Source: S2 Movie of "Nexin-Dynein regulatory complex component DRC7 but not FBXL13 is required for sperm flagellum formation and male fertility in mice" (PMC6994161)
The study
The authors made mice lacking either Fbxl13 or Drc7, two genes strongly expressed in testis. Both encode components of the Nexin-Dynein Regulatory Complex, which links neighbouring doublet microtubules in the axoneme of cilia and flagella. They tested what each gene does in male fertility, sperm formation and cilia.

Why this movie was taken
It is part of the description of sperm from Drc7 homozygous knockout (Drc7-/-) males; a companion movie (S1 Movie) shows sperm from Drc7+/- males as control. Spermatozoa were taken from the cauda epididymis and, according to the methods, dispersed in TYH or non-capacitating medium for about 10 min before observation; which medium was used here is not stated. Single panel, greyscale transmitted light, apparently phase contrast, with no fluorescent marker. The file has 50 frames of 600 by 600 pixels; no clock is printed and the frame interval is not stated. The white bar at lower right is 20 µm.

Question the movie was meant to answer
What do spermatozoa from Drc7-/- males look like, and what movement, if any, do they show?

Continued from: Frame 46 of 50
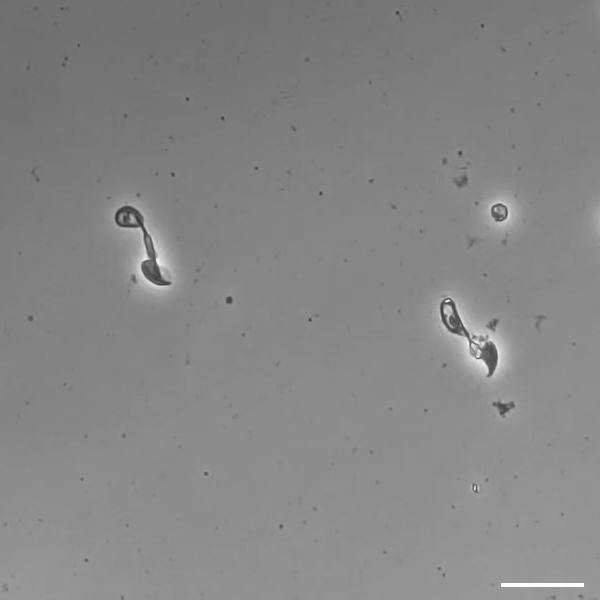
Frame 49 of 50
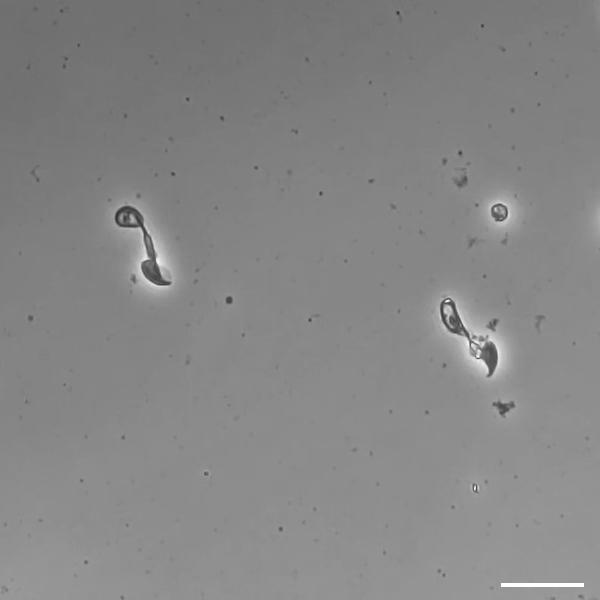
Both Drc7-/- sperm remain immobile in every frame from 46 to 49: neither head rocks, no bend enters the thickened segment or the thin stalk, and the loops hold their shape. Meanwhile loose specks drift on, most by up to about half a micrometre, so time is still passing without any visible motor output from the tails.

What two sperm cannot show is whether DRC7 matters for axonemes in general. Motile cilia are also mostly 9+2 but much shorter, and lack the outer dense fibres and fibrous sheath built around a sperm axoneme. In the paper's companion movie of Drc7-/- ependyma, the ciliary layer moves and particles stream along the tissue, as they do over wild-type ependyma. These cilia therefore still assemble and beat without DRC7, although subtle waveform defects could be missed. The tail defect thus probably points to a demand particular to building or keeping a sperm tail.

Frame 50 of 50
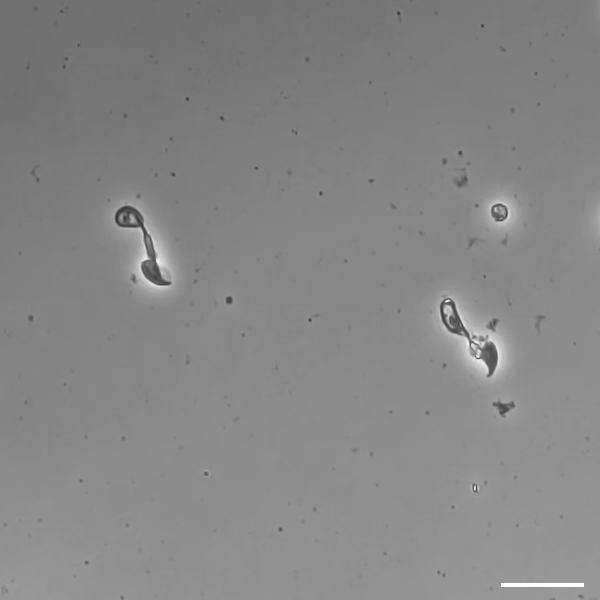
Both Drc7-/- sperm end the movie as they began. Between frames 49 and 50 neither head pivots, no bend enters the thickened segment or the thin stalk, and both loops keep their shape, so no tail movement has appeared at any sampled time.

Shortness alone may not explain this. If each loop is a single turn, tracing it with the segment or stalk gives only about 25–30 µm of tail, roughly a quarter of normal. Yet regrowing Chlamydomonas flagella can beat when only several micrometres long, so a short but well-ordered axoneme should be able to bend unless stiff surrounding structures or adhesion to the glass prevent it. Disordered doublets or uncoordinated dyneins are therefore probable contributors, with cell death or lack of ATP not excluded. The movie's answer is narrower: these two sperm have hooked heads, short looped tails and no visible motility.

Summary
Mouse sperm swim when dyneins slide the doublet microtubules of a 9+2 axoneme and linkages, including the nexin-dynein regulatory complex that contains DRC7, help turn sliding into coordinated bending. From frame 1 to frame 50, two Drc7-/- cauda sperm keep hooked heads and short tails ending in loops. No head pivots, no bend forms, and neither loop opens; every part measured stays within about 0.01 µm.

Meanwhile most loose specks move about 4–8 µm in a common direction, so slow drift dominates, with Brownian scatter added. Sideways scatter of just under 1 µm suggests roughly a quarter to half a second in total if the specks are 0.5–1 µm wide and diffuse freely, and longer if the glass slows them; no clock confirms this. The sperm resist the drift and are probably attached to the glass. The tails probably formed abnormally, but breakage, adhesion, ATP loss and death remain possible.

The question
The movie clearly answers what these two Drc7-/- sperm look like: frame 1 and every later frame show hooked heads on short tails, one with a thickened segment and rounded loop, the other with neck vesicles, a thin stalk and a longer loop. It answers movement partly. Neither cell beats, twitches or swims through frame 50, while specks carried past them show that time is passing. Drc7+/- sperm in the companion movie have long tails that beat and carry them forward, which ties the defect to DRC7 loss if handling was the same. A slow beat, rare twitches or sub-resolution movement could be missed, and adhesion could hide a weak beat. Two cells cannot represent the male, show when the defect arose, or give its cause.

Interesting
1. Both loops point upstream in the drift, yet neither swings round (frames 1–50). The tails are probably stuck to the glass or stiff, so the stillness may understate any dynein activity; moderately sure. Non-adhesive chambers, or demembranated sperm given ATP, would test this.

2. Each loop encloses dense material that stays fixed, placed differently in the two cells, while a tiny granule beside the rim in the clear part of the longer loop shifts by roughly 0.5–1 µm, mostly before about frame 15. The dense part could be folded axoneme with accessory fibres, or residual cytoplasm, next to a more watery pocket. I am confident that the dense part is still, but not of what it is. Electron microscopy, or staining for acetylated tubulin, outer dense fibres and mitochondria, in testicular and cauda sperm would distinguish these and date the defect.

3. Drc7-/- ependymal cilia in a companion movie still beat and particles stream past them, so loss of DRC7 does not stop every axoneme. The tail defect probably reflects a demand particular to sperm tails; moderately sure, because waveform was not measured. Comparing axonemes of cilia and of spermatid tails by electron microscopy would test this.

4. One head carries a steady pale bulge in its concavity, and the other sperm has vesicles at its neck. These could be lifted acrosomal membrane and retained cytoplasm, or signs of earlier death; low confidence, because phase halo contributes. Acrosome lectin and viability stains, compared with Drc7+/- sperm, would test this.

